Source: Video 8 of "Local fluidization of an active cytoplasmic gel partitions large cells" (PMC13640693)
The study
The authors use cell-free cycling Xenopus laevis egg extract, with frog and medaka embryos, to study the mechanics of cytoplasm around the time of division.

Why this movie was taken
A nitinol wire needle about 100 µm thick, inserted vertically and viewed from below, is used to pull on an aster from its edge, in two 100 µm steps at 10 µm/s. The extract is probably the actin-intact one (Video 8); a companion movie uses 10 µM latrunculin B, which depolymerizes F-actin, and no label says which this is. Left panel: Tau-mCherry, microtubules (magenta). Middle: 1 µm PEG-coated Fluoresbrite YG beads (green), which report movement of the cytoplasm. Right: merge. Frames are about 2.6 s apart; the clock runs from 0:00:00 to 0:01:07. Scale bar 200 µm.

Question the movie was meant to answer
How do the aster and the surrounding beads respond, in shape and position, when the needle is moved?

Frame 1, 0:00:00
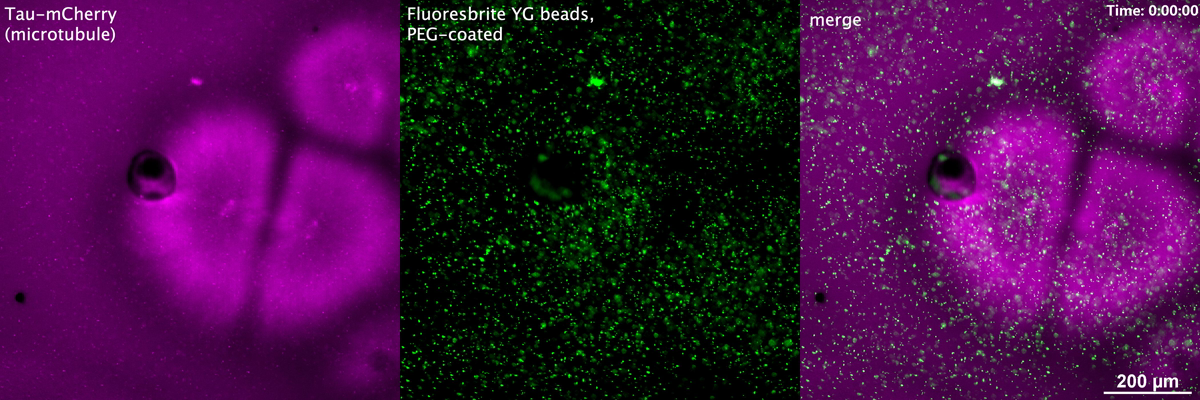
The system is undiluted frog egg cytoplasm that organizes itself into cell-like territories without membranes. Each territory is a microtubule aster, grown outward from centrosomes by nucleation of short microtubules, with dynein, organelles and F-actin filling and coupling the network. In related frog extracts, microtubules, organelles and F-actin move together and deform as one gel [PMC7759381]. Where neighbouring asters meet, antiparallel microtubules recruit Aurora B (of the chromosomal passenger complex) and Kif20A [PMC12516129], and the zone locally loses microtubules and F-actin and softens [PMC7759381]. In an embryo, such zones guide the cleavage furrow.

Here Tau-mCherry shows several large asters, probably in interphase. The one to be pulled, roughly 300 by 480 µm, is pressed against a similar neighbour across a narrow microtubule-poor cleft, which suggests the two are sisters. A small bright pair of structures at its centre is probably its two centrosomes, since in another movie of this study such Tau-bright pairs flank a nucleus. Two brighter patches face each other across the middle of the cleft, possibly the remains of the spindle midzone. Microtubule signal is strong toward the periphery and falls off into a dim rim outside.

The needle already sits in the aster's outer edge, with microtubules reaching up to its surface, and beads are spread through both aster and surroundings. With no displacement yet, this is the reference shape. The pull asks whether the aster moves as one gel, stretches locally, or lets the needle slip through like a fluid, and how far strain crosses the cleft.

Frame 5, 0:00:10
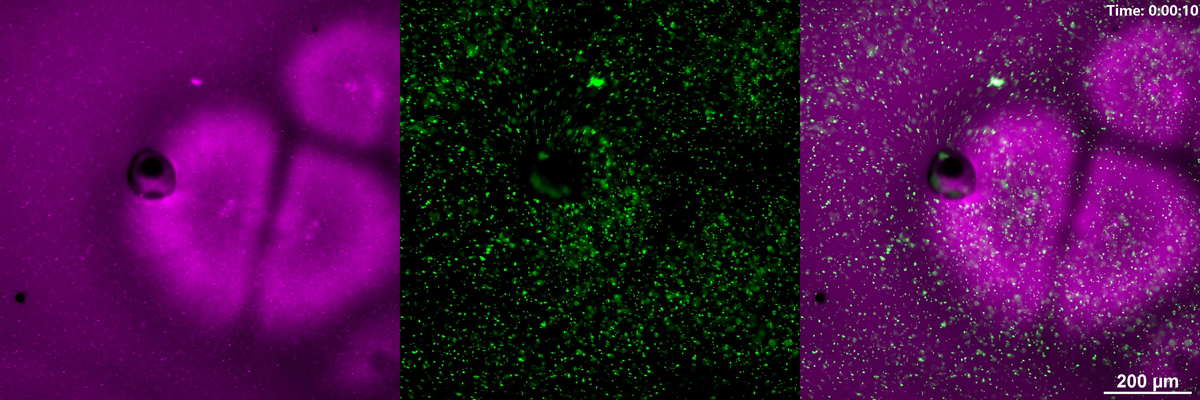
The aster has not yet been pulled. Over these ten seconds the needle stays in place, the aster keeps its outline, and its central microtubule structures and the cleft with its sister stay put to within about a micrometre. The microtubule network therefore serves as a steady baseline: at this timescale it shows no clear growth, contraction or drift of its own, so later displacement can be assigned to the needle.

The cytoplasm just outside the aster is less quiet. Beads in the microtubule-poor rim beside the needle become short streaks fanned around it at 5 s, weaker at 7 s and stronger at 10 s. They end up within about a micrometre of where they started, so the motion is back and forth, probably a sideways shudder of the needle shaking the nearby cytoplasm. Beads within the aster stay mostly point-like, which would fit a network that resists flow more than the surrounding cytoplasm, though this disturbance is too small and local to test that.

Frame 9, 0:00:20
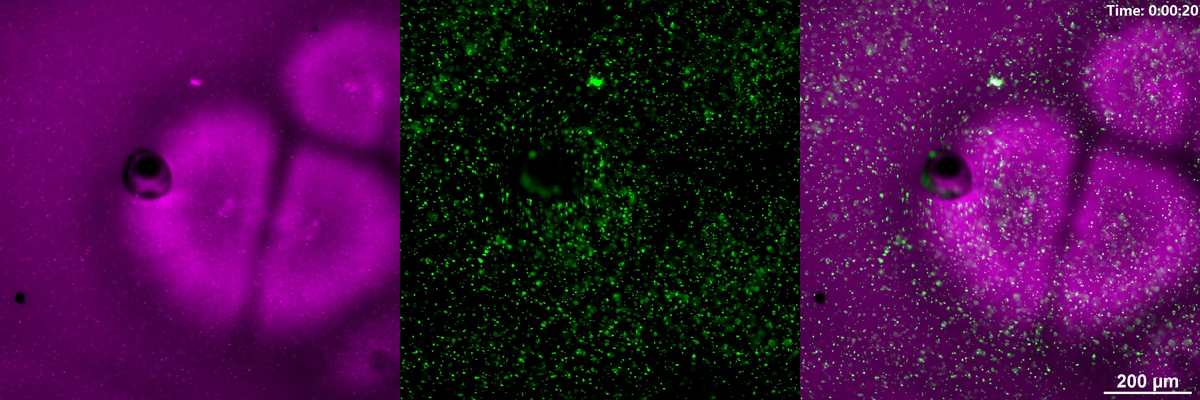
The pull on the aster begins only at the end of this interval, and the aster yields to it at once over a long distance. Through 18 s the microtubule network holds its resting shape. By 20 s the needle has moved roughly 10 µm outward, away from the aster centre, which fits about a second of travel at 10 µm/s.

The aster edge stays in contact with it: no microtubule-free gap has opened on the needle's inner side. The central microtubule structures already follow by about 3 µm. The beads, recorded slightly later in each frame when the needle has gone about 23 µm, show the same gradient: in the pulled direction they advance about 16 µm just behind the needle, 8 µm at the aster centre and under 2 µm in the sister. Beads in the cytoplasm ahead of the needle are pushed by about 10 µm.

Strain is therefore graded rather than confined to the needle, and the aster has not moved as a rigid whole. A soft, viscoelastic network coupled by microtubules, and by F-actin if intact, would stretch this way, but flow of a viscous fluid dragged by the needle would also grade with distance.

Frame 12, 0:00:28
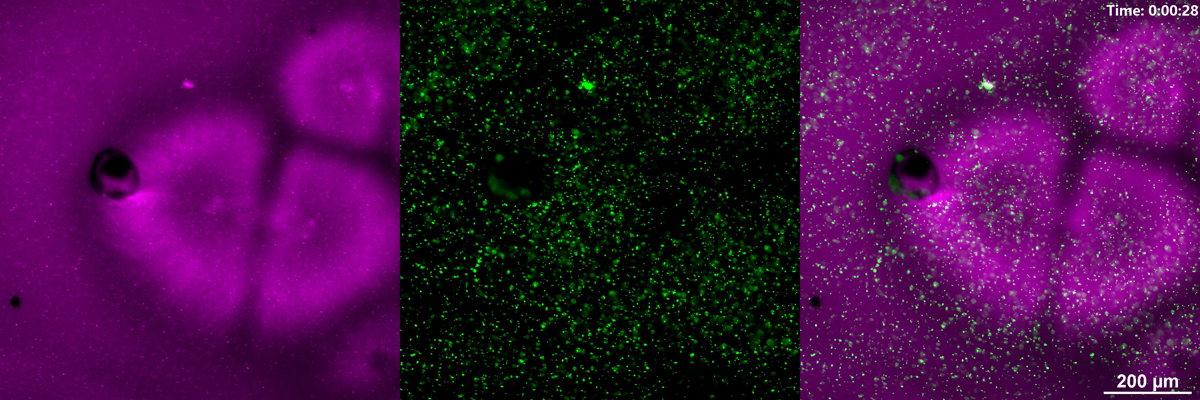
The aster is now being drawn out by its edge, stretching as a soft, connected network rather than moving rigidly or letting the needle slip free. As the needle travels about 75 µm outward, at close to the set 10 µm/s, the attached margin follows and the rounded outline tapers to a point. The central microtubule structures follow by about 27 µm, a little over a third of that, so the needle-side half takes up most of the extension. The beads show where: those 80 to 150 µm behind the needle keep up with 75 to 90% of its motion, then the fraction falls steeply toward the aster centre, so the stretch is largest in the dimmer interior rather than at the needle surface.

Motion also crosses the cleft: the sister's centre and the third aster shift roughly 8 µm the same way. Because the pulled aster's cleft-side margin moves farther than the sister's, the cleft widens at its end near the third aster. The bright aggregate outside moves nearly 20 µm, and beads ahead of the needle are pushed, though those 150 µm ahead follow by only about 55%. Cytoplasm behind the needle, inside the aster, is thus carried along more fully than cytoplasm in front.

A Tau-bright fan sharpens at the needle's trailing side, probably microtubules gathered and aligned along the pull. This fits a viscoelastic gel, but elastic strain and viscous flow cannot be separated while the needle is moving.

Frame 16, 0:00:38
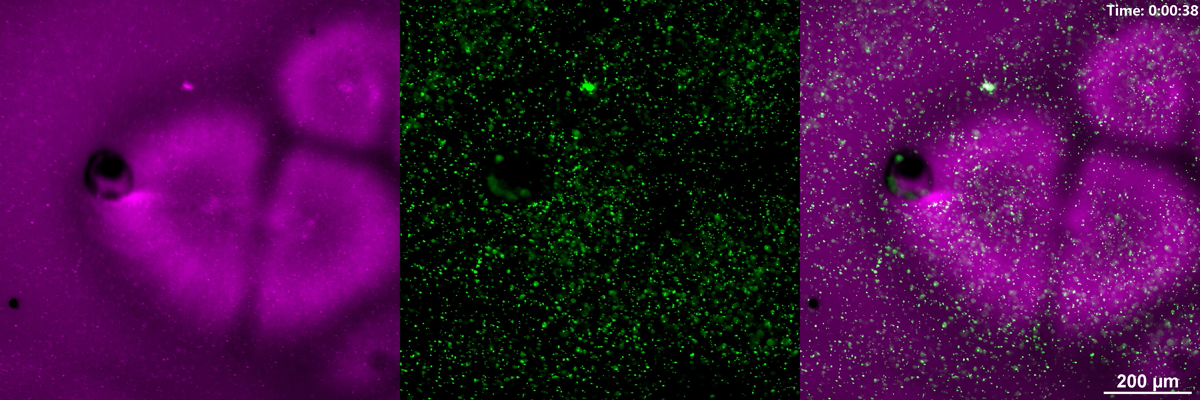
The aster is now being held in its stretched state. The needle finishes its first step with a last 10 to 15 µm by about 30 s, for a total near 100 µm, then stays put. The aster's central microtubule structures end about 36 µm from rest, so centre and edge remain some 60 µm farther apart than before. The tapered margin stays against the needle, and the microtubule fan at its trailing side persists.

During the hold, the pulled aster and its sister show no recoil or creep: their beads and central structures move by about a micrometre or less. The cytoplasm outside is not quite so still. Beads ahead of and beside the needle drift back by 2 to 3 µm, against the pull, and the aggregate does the same, while before the pull this region moved less than a micrometre in 18 s.

Most motion therefore stops with the needle, as a viscous fluid would do, but a small part of the displaced cytoplasm returns slowly. That could be elastic recoil of the outer cytoplasm or a return flow that evens out pressure. Inside the aster, a gel pinned by the needle would hold this shape while stress relaxed unseen through crosslink or microtubule turnover. Releasing the needle would be the clearer test.

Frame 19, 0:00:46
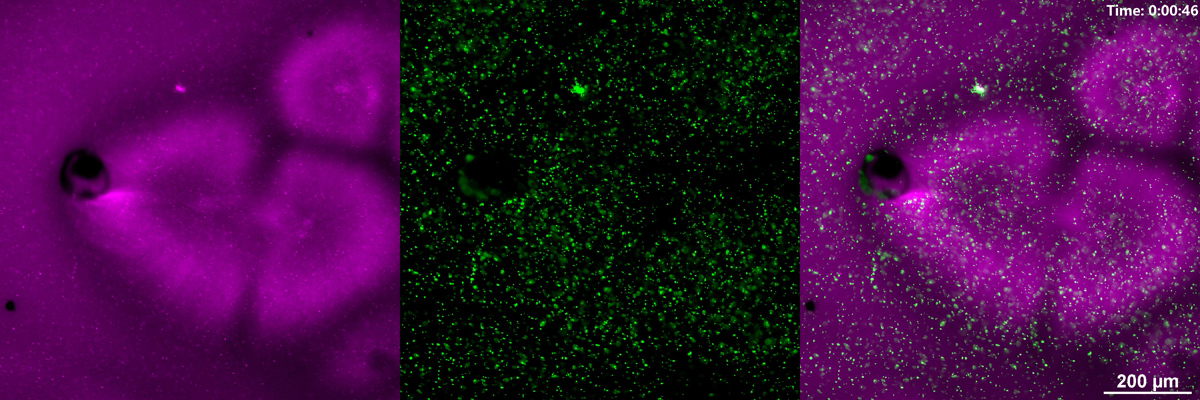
The aster is being stretched again, and it follows at least as well as in the first step, which argues against the needle having torn free. The second pull starts near 40 s and carries the needle about 54 µm outward. The tapered margin goes with it, and the central microtubule structures advance about 22 µm, roughly 40% of the needle's motion. Within this pull the fraction rises from 38 to 44%, although the centre now lies some 60 µm farther from the needle than at rest.

Drag on a centre that has become more distant should weaken in a simple viscous fluid. A rising fraction fits better with a drawn-out network that has pulled taut, or with more of the aster being gathered behind the needle. The Tau-bright fan at the trailing side becomes longer and brighter, fitting further bundling and alignment of microtubules along the load. The sister and third aster shift about 8 µm and the outside aggregate about 18 µm the same way, so motion again spreads beyond the pulled aster.

The cleft responds unevenly. Its end near the third aster opens wider, to roughly 100 µm, while its middle, on the line joining the two aster centres, loses contrast against dimming flanks. Network may be drawn into that stretch, perhaps along a midzone remnant tethering the sisters, though a focus change could contribute.

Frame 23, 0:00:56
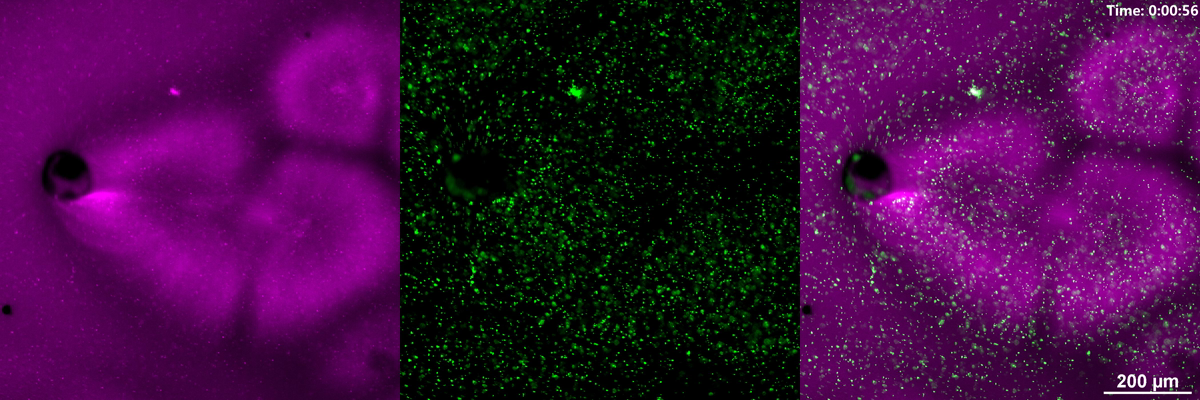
The aster has reached its second stretched state and is now held there. The needle covers its last 40 µm or so by 51 s, completing a step close to 100 µm, then stays put. The margin is still against it, so the aster has taken nearly 200 µm of edge displacement without visible tearing. Its centre advances another 20 µm, about half the needle's motion, so the coupling seen earlier in this pull continues to tighten. The microtubule-rich periphery forms two arms converging on the needle, its dimmer interior is drawn out between them, and the central pair smears into a faint streak along the pull.

The cleft's end near the third aster opens to well over 100 µm, about twice its resting width, while its middle stays partly filled. The sister asters therefore part at one end yet remain joined along the line between their centres.

Outside the aster, the aggregate advances about 14 µm with the needle and roughly 6 µm sideways toward the pulling axis, probably because cytoplasm moves in behind the needle, as a nearly incompressible medium must. After the needle stops, this outer cytoplasm drifts back by about 2 µm and further toward the axis, as in the first hold. The aster itself keeps its taper and Tau-bright fan without clear recoil or creep, but pinning again prevents us from telling stored elastic stress from dissipated stress.

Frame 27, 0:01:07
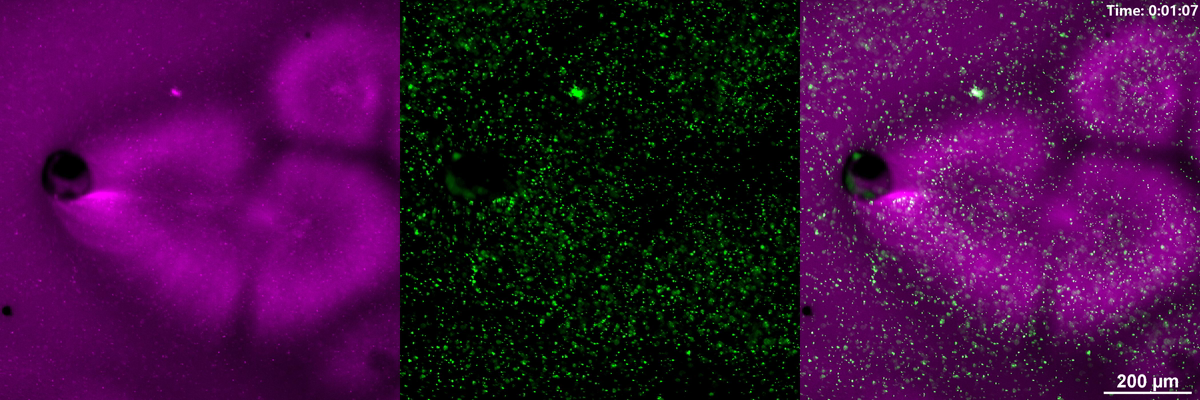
The aster stays in its second stretched state until the movie ends, about 16 s after the needle stopped. The taper, the Tau-bright fan, the central microtubule structures and the cleft, open at one end and partly filled at its middle, all keep their places to within about a micrometre. The aster therefore neither pulls away from the needle nor visibly evens out its strain by drawing its centre toward the stretched edge.

The cytoplasm outside does move. Beads ahead of and beside the needle drift back by about 2 to 4 µm between 56 and 67 s, roughly 0.3 µm/s, and the aggregate by nearly 3 µm, against the pull and toward the pulling axis. This is the same slow return as after the first step. It may be elastic recoil of cytoplasm that the needle does not hold, or a flow that levels pressure in the sample. The pinned aster resists it.

In interphase extracts, microtubule plus ends grow at about 30 µm per minute [PMC5207775], so the hold is probably too short for regrowth to reshape a structure this large. Crosslinks could still rearrange and dissipate stress without changing its outline.

Across both steps, the aster deformed as a cohesive, stretchable body that dragged its neighbours and surrounding cytoplasm along. Whether its shape is stored elastically remains untested, since the needle was never released, and this movie alone cannot assign the coupling to F-actin.

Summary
Undiluted frog egg cytoplasm organizes into membrane-free territories, each a microtubule aster with embedded organelles and F-actin (unless depolymerized). Narrow microtubule-poor clefts separate them. From 0 to 18 s, the gripped aster kept its resting shape while beads beside the needle briefly streaked, probably from needle vibration. From about 19 to 30 s, the needle drew the aster's edge nearly 100 µm outward. The rounded margin tapered and the central microtubule structures followed by about 38% of that distance, so the near half stretched most. A Tau-bright fan formed behind the needle, probably from gathered and aligned microtubules. During the hold to about 40 s the aster stayed still, while cytoplasm outside drifted back by 2 to 3 µm. In the second step, about 40 to 51 s, the centre followed more closely (about 45%), the fan lengthened, and the cleft opened at one end while filling at its middle. Neighbouring asters and outside cytoplasm also moved. In the final hold, to 67 s, the aster kept this shape and the outside cytoplasm again crept back. This fits a cohesive viscoelastic material, although stored elastic stress in the aster was never tested.

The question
Largely answered for shape and position. The aster stretches from round (0, 20 s) to tapered (38 s) and further to a point (46, 67 s), still against the needle and without obvious tearing. Over about 190 µm of needle travel, its centre moves about 80 µm, the third aster nearly 30 µm, the sister's centre just over 20 µm, and the aggregate about 50 µm outward. The beads move in a smooth, graded field: in the first step, those 150 µm behind the needle, inside the aster, follow about 80% of its motion, and those 150 µm ahead about 55%. Stretch peaks at roughly 40% per step in the aster's interior between needle and centre. Needle release and a matched latrunculin comparison are still needed to separate elasticity, viscous drag and F-actin's role.

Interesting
1. The cleft opens at its end near the third aster, from about 50 to 115 µm wide, while its middle loses most of its contrast. A soft boundary may part where it is free but stay tethered along the line between the sister centres, perhaps by a spindle-midzone remnant. Confidence is high for the opening and moderate for the filling, since focus could contribute. Z-stacks with labelled chromosomal passenger complex would test this.

2. The Tau-bright fan is one-sided and gains a sharp edge. It could mark aligned bundles bearing load, or a fold or slip plane beside the needle. The centre also follows the needle by a rising fraction, from about 30% at the start of the first pull to about half at the end of the second, as if the network pulled taut. The fan and rise are clear, but their cause is not. Polarization microscopy, EB1 comets, force measurement and laser cutting, watching for recoil, would distinguish these.

3. Outside the asters, cytoplasm moves as in a nearly incompressible medium: the aggregate behind the needle moves toward the pulling axis, while a dark body about 400 µm away moves outward and away from it. After each stop, beads there drift back a few micrometres while the aster stays put. Confidence in the drift is moderate to high, since it follows both steps and exceeds the baseline; elastic recoil and pressure-driven return flow both fit. Longer holds, needle release and pulls in aster-free extract would test it.

